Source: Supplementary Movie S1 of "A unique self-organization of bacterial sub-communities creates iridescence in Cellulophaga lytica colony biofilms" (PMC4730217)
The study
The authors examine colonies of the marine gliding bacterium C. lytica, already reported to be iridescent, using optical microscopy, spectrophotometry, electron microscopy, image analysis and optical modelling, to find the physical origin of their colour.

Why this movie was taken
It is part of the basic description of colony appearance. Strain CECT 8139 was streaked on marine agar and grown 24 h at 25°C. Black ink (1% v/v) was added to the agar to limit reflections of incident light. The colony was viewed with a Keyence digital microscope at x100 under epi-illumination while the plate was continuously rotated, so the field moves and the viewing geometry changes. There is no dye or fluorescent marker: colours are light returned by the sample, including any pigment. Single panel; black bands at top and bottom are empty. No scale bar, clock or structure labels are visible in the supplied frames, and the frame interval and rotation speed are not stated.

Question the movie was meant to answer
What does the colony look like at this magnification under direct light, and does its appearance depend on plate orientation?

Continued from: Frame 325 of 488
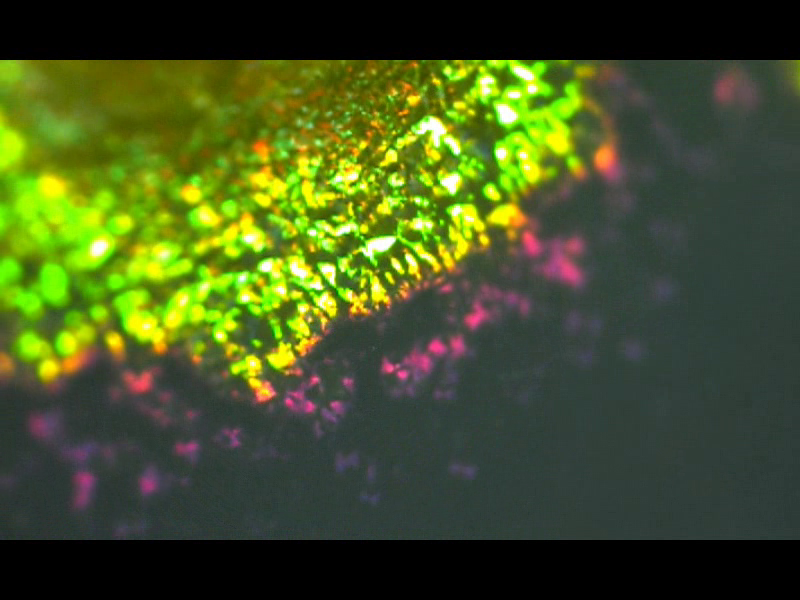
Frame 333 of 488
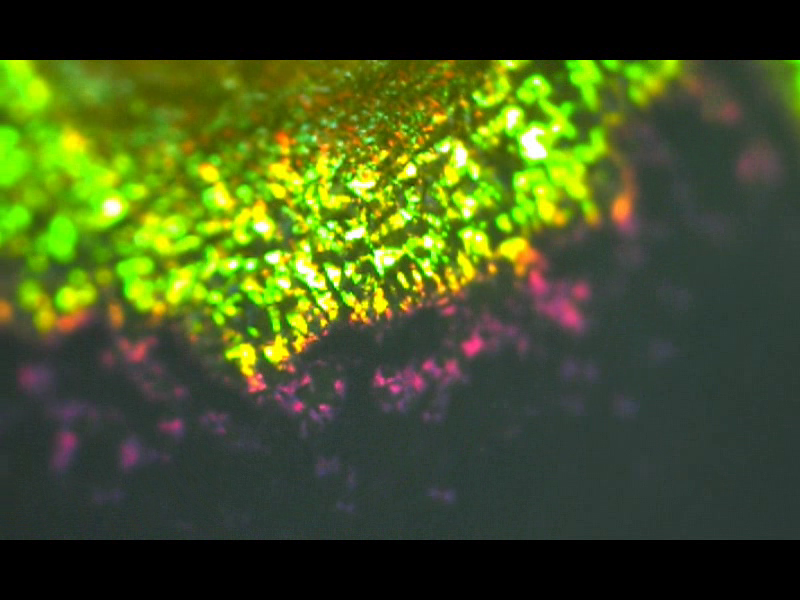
Several rim arrays leave alignment over roughly nine more degrees of turn, and their fading helps separate camera clipping from real colour change. The curved domain, left mostly yellow last time, becomes greener as it dims: its green stays saturated while its longer wavelengths drop, so that yellow was partly clipping. At the edge, the domain that had turned from orange to yellow dims below saturation yet stays yellow, while an elongated yellow neighbour nearer the lobe fades to orange. Opposite hue courses at unsaturated brightness suggest that edge arrays change reflected wavelength with angle, or that overlapping arrays of different hue exchange dominance.

Arrays also differ in how abruptly they fade. Near the margin, a broad domain stays white for most of the turn, then quickly breaks into small yellow-green highlights; saturation may have hidden an earlier decline. Meanwhile, a domain farther along the rim grows a large saturated core, and the oval one keeps its own. Such opposite responses fit differently tilted arrays, although blur and uneven light may contribute where several edge domains dim together.

Domains keep their neighbours, the rounded one stays evenly green, and the pigmented interior hardly changes.

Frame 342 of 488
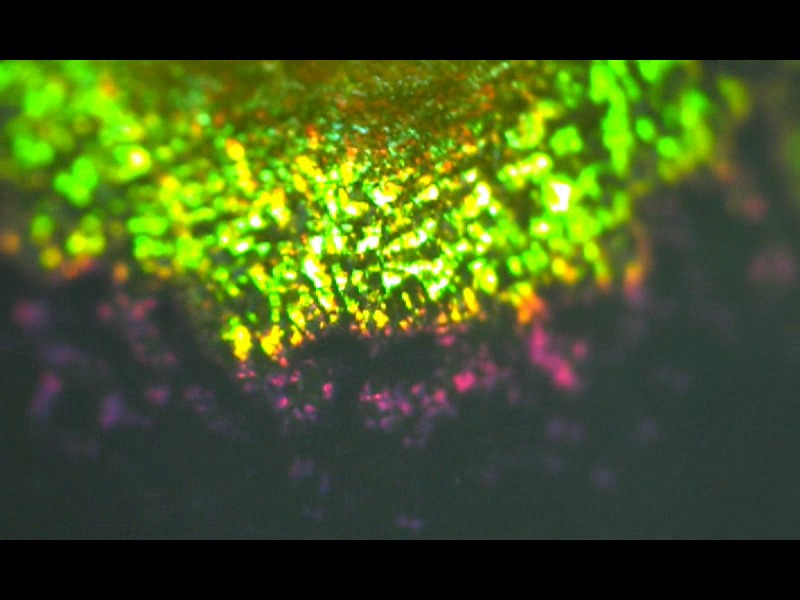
Cell arrays at the rim keep passing through alignment as the colony turns about eleven degrees, and one group completes its flash within that turn. A small patch in the marginal cluster beside the lobe goes from yellow to a white core, then fades to plain green, so its rods probably share a tilt closely. The oval domain deeper in, long saturated, loses its flare more slowly, leaving a smaller, yellower core.

The rounded domain I called evenly green keeps that hue but takes on a lobed outline. It is probably several arrays, not one, although changing focus could also expose the lobes.

Outside the incoming margin, two outposts dim and shift from pink to violet, while those ahead of the lobe stay pink. These cells reflect too weakly for white-core clipping to explain the change. A shift toward shorter wavelengths or loss of the redder of two reflections could, though uneven light may contribute.

Neighbours are retained, so gliding is not visible, and the interior stays yellow-brown.

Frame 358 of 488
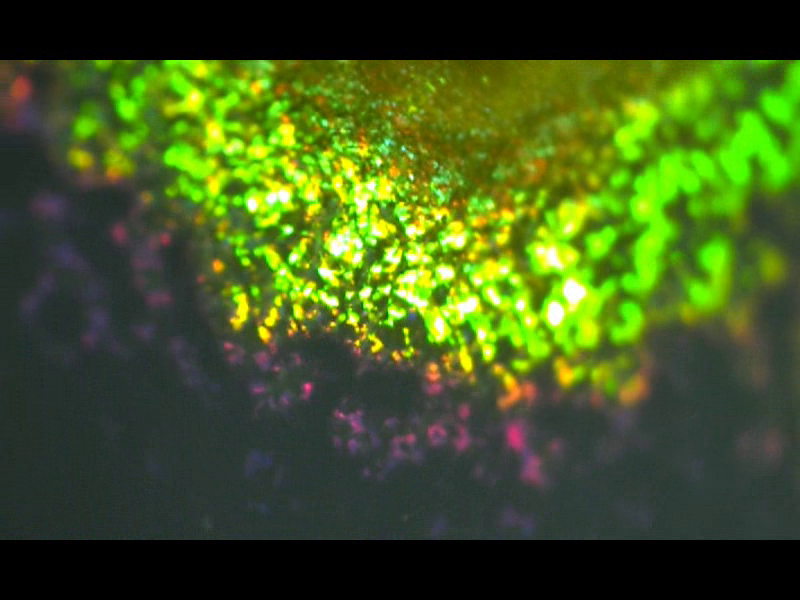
Neighbouring cell arrays enter and leave alignment separately as the colony turns about fifteen to twenty degrees. Beside the lobe, a small core next to a long-saturated domain brightens and grows into a second white spot, and a row of three cores behind them later merges into one broad flare. Farther along the rim, a small round domain shrinks and nearly vanishes while the chain of green domains beside it stays bright. It dims without passing through another hue, as expected if its array simply stops directing light into the lens, although this stretch is defocused.

At the lobe, the regular rows of highlights give way to more scattered spots. The bars I read as separate domains may therefore partly reflect which cells were aligned at that angle, not fixed boundaries.

Many outposts fade toward violet, and the compact pink one ahead of the margin breaks up, supporting several arrays within it; weaker light there could contribute. The interior stays yellow-brown, and the retained layout of the rim still shows no gliding.

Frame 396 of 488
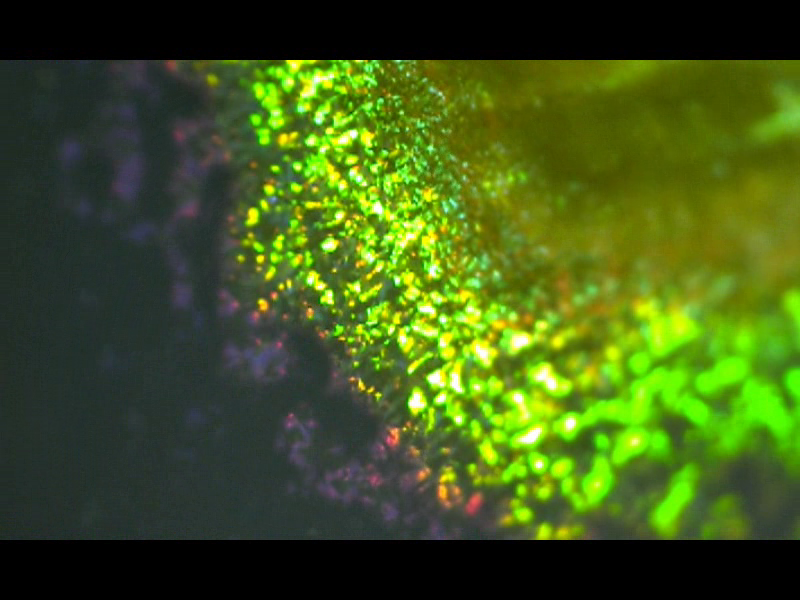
The outposts respond most consistently as the colony turns roughly thirty degrees more. Ahead of the lobe, most pink patches fade to violet, while arrays at the adjoining edge go from orange through yellow to yellow-green without a white core. Both shifts run toward shorter wavelengths, as interference predicts for light meeting an array at a steeper slant, although arrays of different hue could exchange dominance. Clipping explains little in such dim cells. A neighbouring orange edge array turns redder instead, so a change in lighting alone is unlikely.

In the rim, an elongated domain behind the lobe tip stays white for part of the turn, then breaks up. Farther along, two domains in the long-steady green chain gain whitish cores; one core then fades while the other shrinks but persists. Their array tilts probably vary internally, though sharper focus may expose the cores.

The interior now filling more of the field stays yellow-brown, consistent with pigment and disordered scattering, and retained neighbours still show no gliding.

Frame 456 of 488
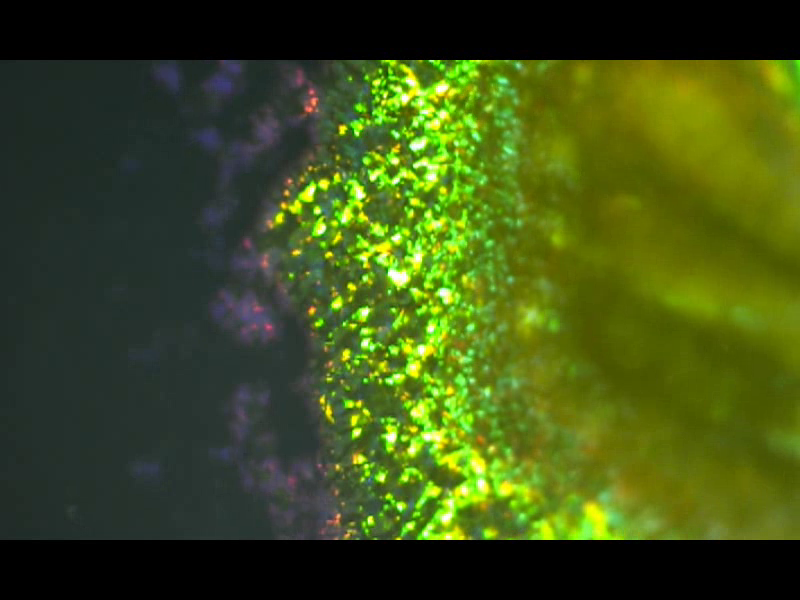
The colony completes its first full turn in this interval, and its flash pattern comes back. When the margin faces as it did at the outset, nearly the same domains are lit and dark in the same hues as in the first frame, and the compact outpost is violet again. The two patterns correlate at about 0.95, against 0.55 to 0.75 after a turn of only about fourteen degrees. Each array's reflection is thus a repeatable response to orientation, set by cell order that outlasted the turn. Lamp drift or lasting rearrangement would not restore it; focus and place in the field return too, so they remain possible contributors.

Over the remaining twenty or so degrees, the outposts take opposite hue courses. Farther ahead of the margin, violet patches become bluer, while a dull pink patch close to the edge strengthens to red and the compact outpost gains small red specks. The shift toward shorter wavelengths I emphasized last time is therefore not general, as expected if outposts mix arrays of different spacing or tilt.

The inner fringe forms a clear blue-green band, and the interior remains yellow-brown.

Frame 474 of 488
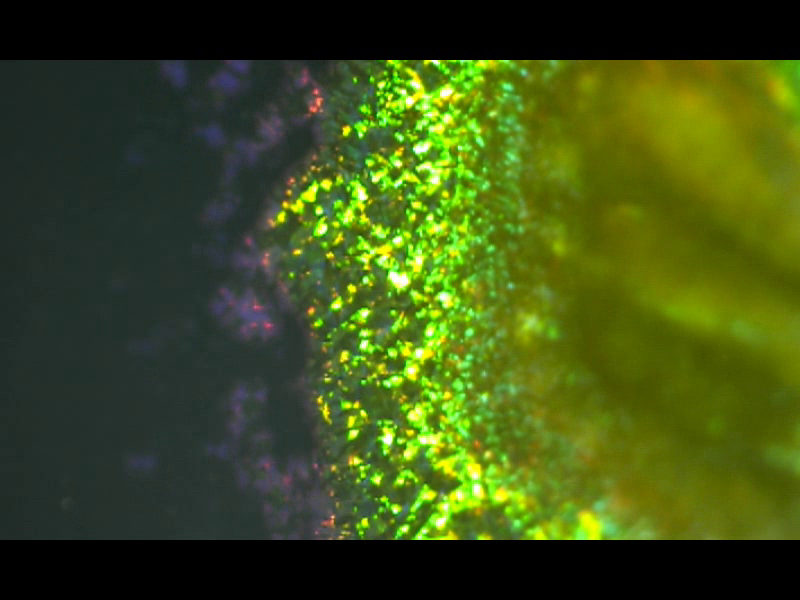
The colony's reflections hold steady once it nearly stops turning, which is a useful control for the earlier changes. After a last turn of only about one degree, the domains sit almost still under the lens. They keep their hues, white cores and neighbours: the saturated domain mid-rim stays white, the edge arc stays yellow, the compact outpost stays violet with its red specks, and the fine blue-green fringe persists. The pattern also closely repeats the one shown at this orientation a full turn earlier.

If lamp flicker had driven the earlier flashes, some should continue now, so the link between flashing and plate orientation is strengthened. Focus also holds steady here, so this pause cannot separate array tilt from the defocus that accompanied some turns.

The stable mosaic fits domains whose average spacing and tilt are fixed on this timescale, beside a yellow-brown interior that is also unchanged. It does not mean that the cells are still. This strain glides fast at its colony edges (PMC3531331), so rods may be exchanging places within domains too small to resolve here, while the local order that makes the colour persists.

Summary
The *C. lytica* colony margin behaves as a mosaic of small reflecting domains, probably packed arrays of rods with differing tilts and perhaps spacings. Pigment and disordered scattering likely account for the interior, whose yellow-brown is the same at opposite orientations.

The movie gives frame numbers but no times. In frame 1, reflections run from violet outposts through a yellow-green rim to a fine blue-green fringe. The plate turns about 380° in all. Domains flash and fade independently: by frame 165 dark gaps behind the lobe tip fill in, and between frames 186 and 342 neighbours often change oppositely. The outposts turn from violet to strong pink by frame 252, about half a turn on, while the fringe loses most of its blue; both changes then reverse. Near frame 419 one full turn is complete, and the flash pattern of frame 1 returns almost exactly. The plate stops about 22° farther on (frame 474), where the pattern matches frame 55 and flashing stops.

Domains keep their neighbours through the turn, so no growth or large-scale flow is visible. Single rods are unresolved and may still glide: this strain glides fast at its edges (PMC3531331), and rods shift within seconds in the companion phase-contrast Movie S7.

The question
The movie answers clearly what the colony looks like: a granular, multicoloured rim of bright points, mostly green and yellow, with red to violet outposts and a duller interior (frames 1, 252, 474).

It also answers orientation dependence. Individual domains switch brightness (frames 165–202, 333–342), and half of the rim pattern's correlation is lost within about 25–30° of turn. The same outpost changes from violet to pink and back (1, 252, 419), yet the rim as a whole stays bright at every orientation. The return of the pattern after one turn (correlation about 0.95) shows that the response is repeatable. Focus and field position return too, so this movie alone cannot exclude them. In companion Movie S4, however, the plate stays still while the incidence angle of the light changes; different domains light up and the colony edge goes from blue-violet to red. Angle-dependent colour is therefore well supported, but the movie does not show cell packing, so its structural origin remains an inference.

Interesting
1. Outposts shift hue largely together, despite local exceptions. In one compact outpost the red reflection rises about 2.5-fold near half a turn while the blue hardly changes, so it becomes pink by gaining red. This suggests a shared tilt or film slope on top of local disorder. Confidence is moderate, because illumination is uneven across the field. Test: angle-resolved spectra of one outpost kept centred, plus surface profiling.

2. Hue runs from violet-magenta through red and orange to green, then blue-green inward. A similar order, blue then green then a red perimeter, is known in another *C. lytica* strain and was attributed to cell width and shape (PMC10425352). The outermost and innermost hues here depend on orientation, so film slope or tilt may also contribute. Test: spectra matched to electron-microscope cross-sections at each position.

3. Some domains flash briefly while others stay bright over wider turns, perhaps because the spread of rod tilts differs; tilted, locally hexagonal domains are reported in *Flavobacterium* IR1 (PMC7276552). Confidence is low to moderate because of clipping and defocus. A gliding-impaired mutant of this strain is almost non-iridescent (PMC3531331), so motility probably helps build the order, although rods that keep moving might be expected to disturb it. Test: unsaturated goniometry of single domains while their rods are tracked.

